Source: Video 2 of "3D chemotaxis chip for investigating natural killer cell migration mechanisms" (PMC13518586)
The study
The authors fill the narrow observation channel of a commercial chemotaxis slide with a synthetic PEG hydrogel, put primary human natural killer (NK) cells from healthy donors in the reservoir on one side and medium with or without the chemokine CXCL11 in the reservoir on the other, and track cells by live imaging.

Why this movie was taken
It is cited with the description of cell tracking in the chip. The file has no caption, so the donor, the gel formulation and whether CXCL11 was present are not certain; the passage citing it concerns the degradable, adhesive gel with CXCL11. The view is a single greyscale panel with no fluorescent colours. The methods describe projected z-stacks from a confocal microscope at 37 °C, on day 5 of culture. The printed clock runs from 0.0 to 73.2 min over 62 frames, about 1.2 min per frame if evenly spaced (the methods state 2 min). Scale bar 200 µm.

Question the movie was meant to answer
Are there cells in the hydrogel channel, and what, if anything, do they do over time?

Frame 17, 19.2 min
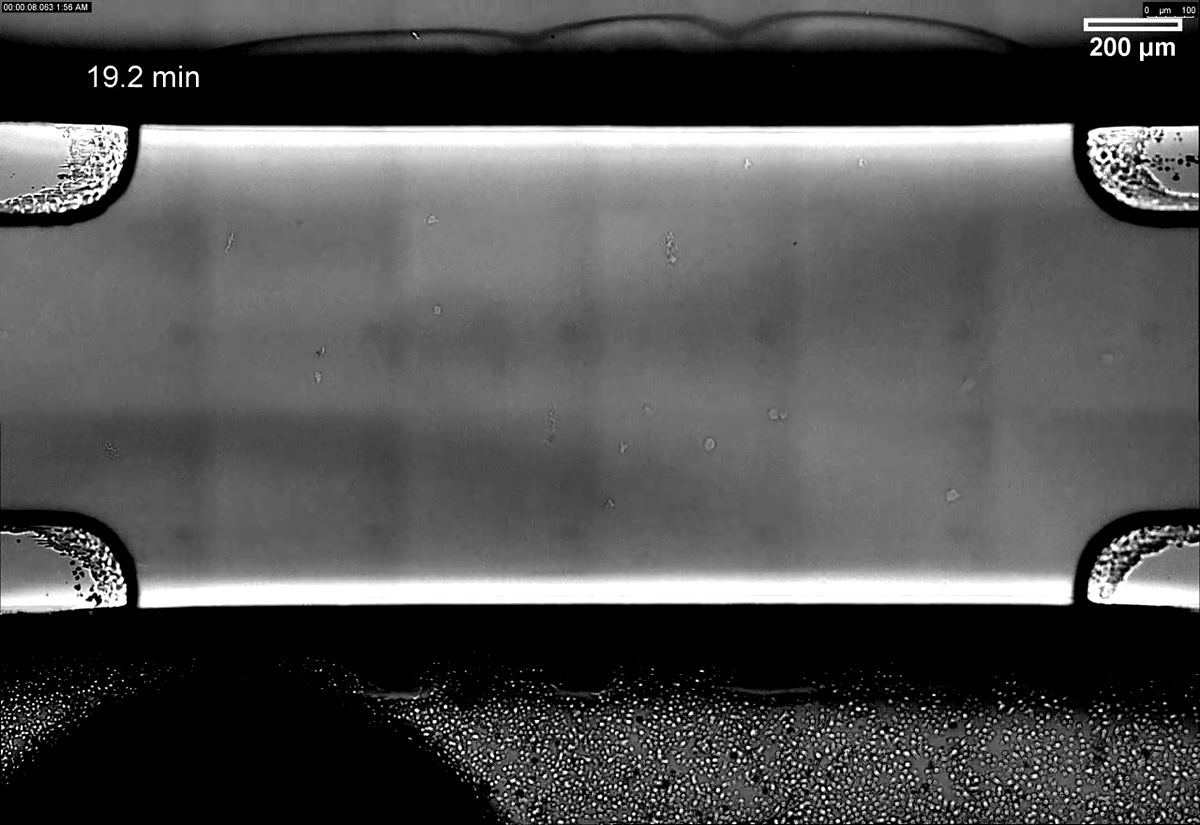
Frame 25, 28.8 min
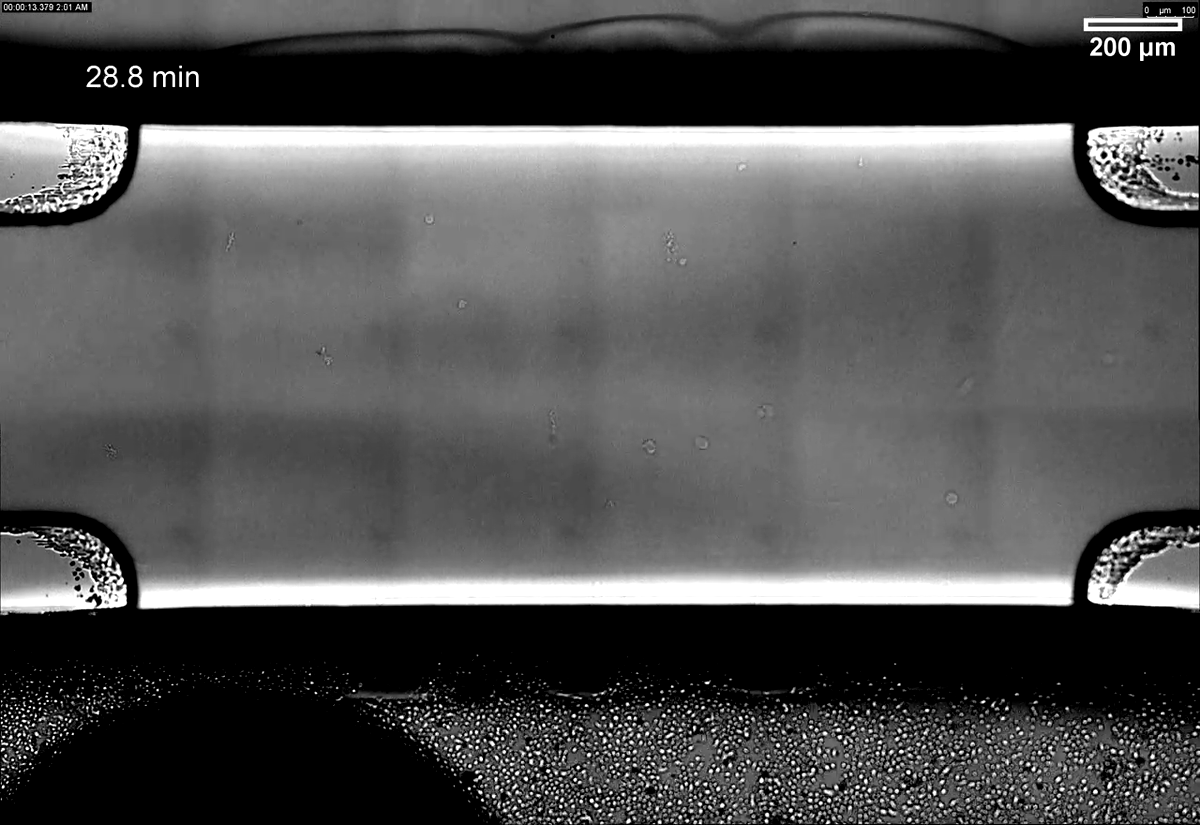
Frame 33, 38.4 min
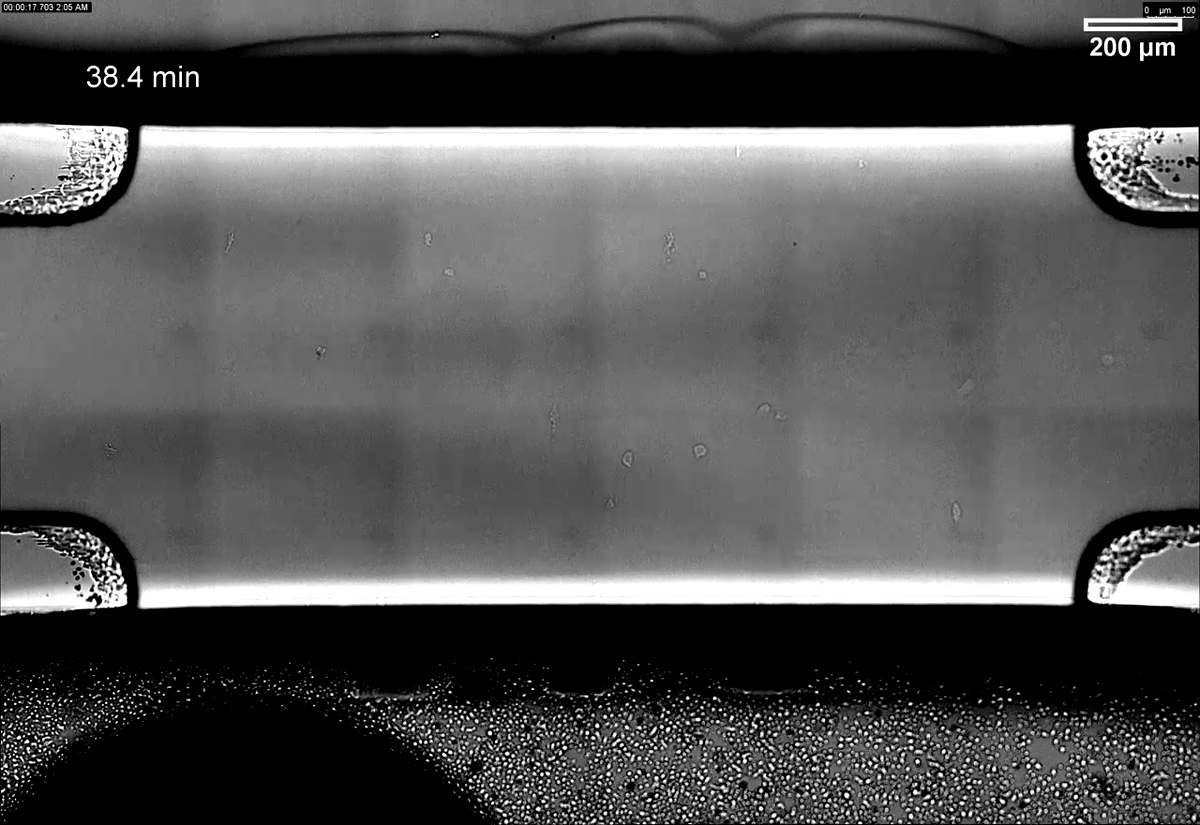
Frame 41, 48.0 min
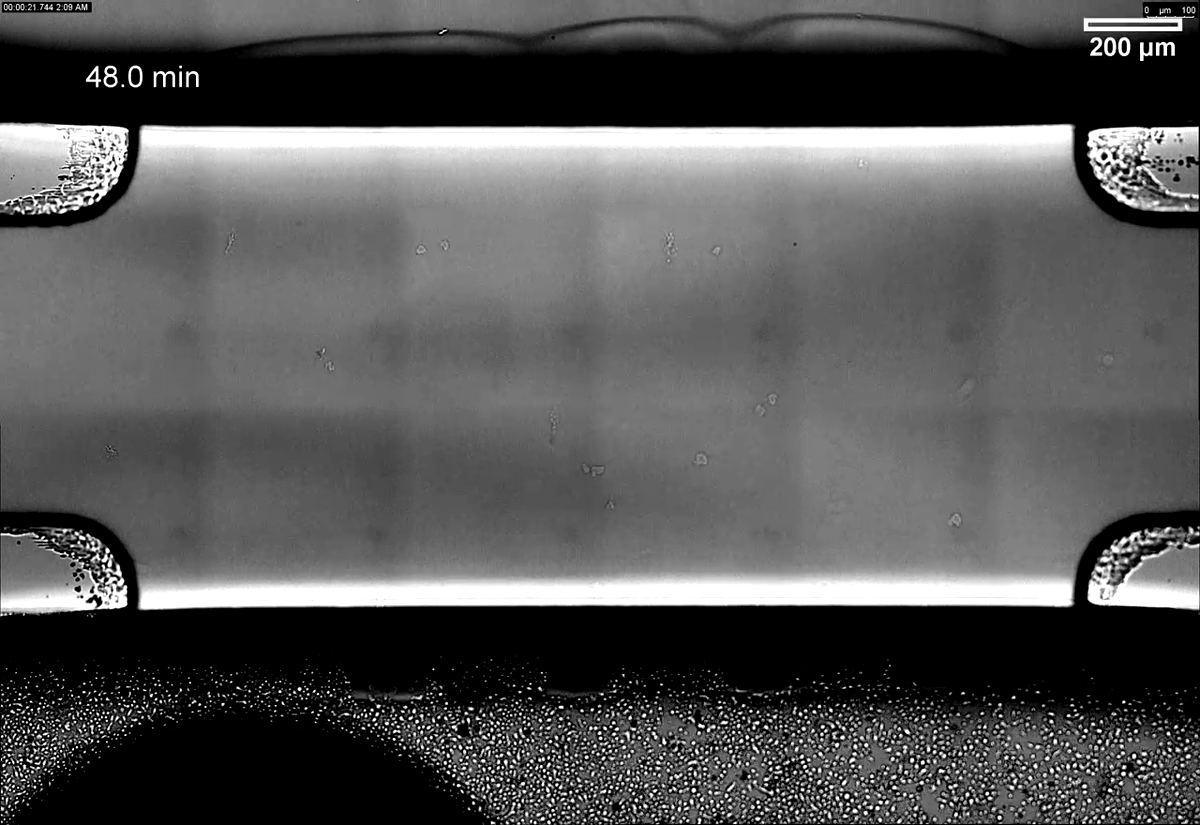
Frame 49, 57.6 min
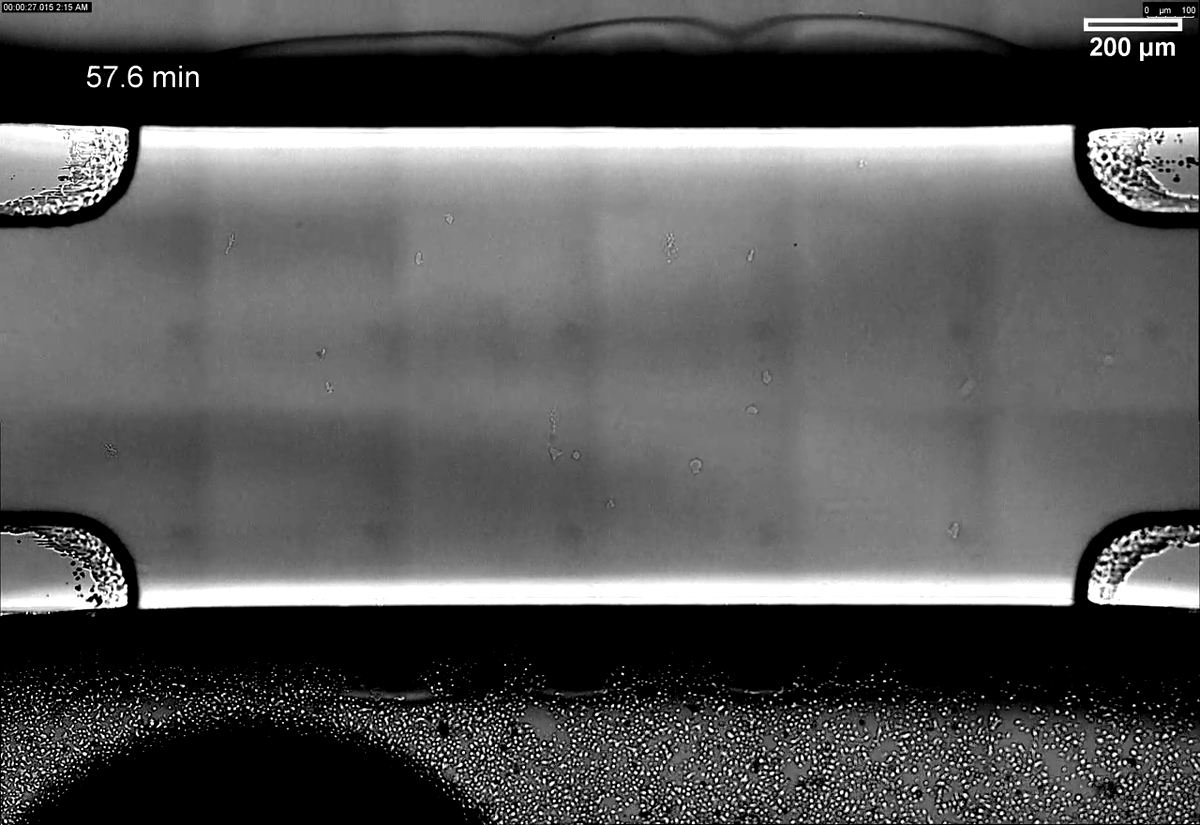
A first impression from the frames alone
Two gel cells meet, travel together through a partial separation, rejoin and then part. Seen: two cells converge at about 25 min, move as one compact outline, loosen to about 40 µm apart while keeping the same heading, touch again and part at about 52 min. Inference: shared heading across the gap is hard to explain by overlap in projection. A membrane tether, leader–follower use of a path opened by the first cell, or a shared gap in the gel could produce it. The background mentions no cell–cell coupling.

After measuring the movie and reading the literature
Gel cells briefly pair up and part again
One pair of cells in a gel was seen to meet, creep along together with one brief gap, touch again and part; another pair met and re-touched without travelling, a third just passed by, and a cell lingered about as long at inert debris, so a special link between the travelling cells is not shown.

First, what could not be tested: depth of each cell, adhesion molecules, blockade and an independent chamber. The cause of the pairing is therefore untested, and the counts are one field, three encounters.

Seen: a small and a larger cell approach, touch at frames 21-22 and move as one body to frame 35. They loosen to 26-36 um between centres at frames 36-40, merge again at 41-43 and split at 44-45. Video1 is the same field magnified; it sharpens the view but is not a repeat. Static debris barely moves, so drift is not the cause.

Searching the whole gel gave two other encounters. One pair meets at frame 5, stays in contact to frame 31, loosens, touches again at 39-40 and parts, almost without travelling. A third pair comes within 35 um at about frames 36-42 and passes. So re-touching occurs in two of three encounters and joint travel in one of three.

Several measurements go against a special link. The shared heading is loose: about 35 degrees apart, and 18% of unpaired comparisons do as well. Walkers made from these two fast cells' steps rarely stay together for 26 frames (0.5-0.8%), but the figure is 5% when real directions are kept and 20-50% for slow cells, so the slow pair is not beyond chance. A lone cell dwells at inert debris for about 16 frames and leaves. No line of signal bridges the gaps; the test finds an injected line of half the cell-rim contrast or more in 85-99% of trials, but fainter ones often escape it. Path following rests on five frames and one pair.

My reading, inferred, is transient stickiness between two motile cells, about 50% likely, with confinement to a shared plane or gap plus chance the main rival. Contacts between IL-2-exposed NK cells lasting tens of minutes are established in microwells (PMC5225448); what remains new here is one anecdotal travelling pair in a synthetic gel. Even identity is assumed: purity is near 65% on day 5 in the donor shown in Fig S9.

The paper tracks cells singly and does not discuss pairs in the text read or in supplementary Figs S1, S9 and S12. Its main figures were not available.

Durations are safest in frames: the printed clock, embedded stamp and Methods give about 73, 33 and 120 min.

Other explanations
1) Shared plane, interface or gap, plus chance, with no adhesion: ~30%. For: speed >=4 um/min on any clock exceeds the paper's 0.4-2.4 um/min average; the null rises to 5% with real directions and 20-50% with slow steps; lingering at debris. Against: fast-cell null 0.5-0.8%; no visible track.
2) Leader-follower use of A's path: ~8%, untested. B passes 5-18 um from A's earlier positions f37-41, about a cell width and automatic for close neighbours; B leads at f45-49. 1 of 3 encounters only.
3) Tether: ~5%. Corridor z = 0.9, -2.3, -0.7 (A/B) and -0.6 to +0.55 (D/E). Positive control: an injected line of contrast 15-20 grey levels (cell rim ~31) gives z>2 in 85-99% of trials, contrast 10 in 44%, contrast 6 in 25%. So a strong straight central line is excluded; a thin or off-axis tether is not.
4) Overlap at different heights: ~7%. Fully merged outlines at f24-25, f31-34 and f42-43 allow it, and Fig S12 shows cells at several depths; repeated rejoining is against it.
5) Drift, splicing: rejected. Division: rejected, both cells are visible separately before f21.

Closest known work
Nearest opened: PMC5225448 (keyword passages): mouse NK cells in IL-2 in microwells make homotypic NK-NK contacts, granule polarisation to neighbours >30 min in ~60%, without killing; LFA-1 and 2B4 at the contact. Same: IL-2-exposed cells in contact for tens of minutes. Left as new: only an anecdotal view of one pair travelling jointly and re-touching in a synthetic gel.
PMC3945532 (opened, keyword passages): IL-2-activated human NK cells conjugate with, attach to and leave target cells; differs: target cells, 2D wells.
PMC6650390 (opened), PMC7568558, PMC3464457, keyword passages only: NK migration or killing assays; nothing on NK-NK pair travel in passages returned.
Not opened, abstract only: PMC4892432 (2B4-CD48 between neighbouring NK cells), PMC6143661 (LFA-1/ICAM-1 T-cell aggregation in tumours), PMC13117676 (leader-follower in microchannel trains).

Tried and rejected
My first draft said all close encounters became long contacts: wrong once the whole gel was searched (third encounter is brief). Independent replication in Video1: same field. Heading correlation: weak. Residence null: strong only with fast-cell steps; 5% to 50% under other inputs. Tether: negative, sensitivity measured. Path reuse: five frames, uninformative. Lingering specific to cells: contradicted by debris dwell. Drift, splicing and division rejected. Eight-plus title/abstract searches for NK-NK or leukocyte pair travel found no matching report, which is limited evidence of absence.

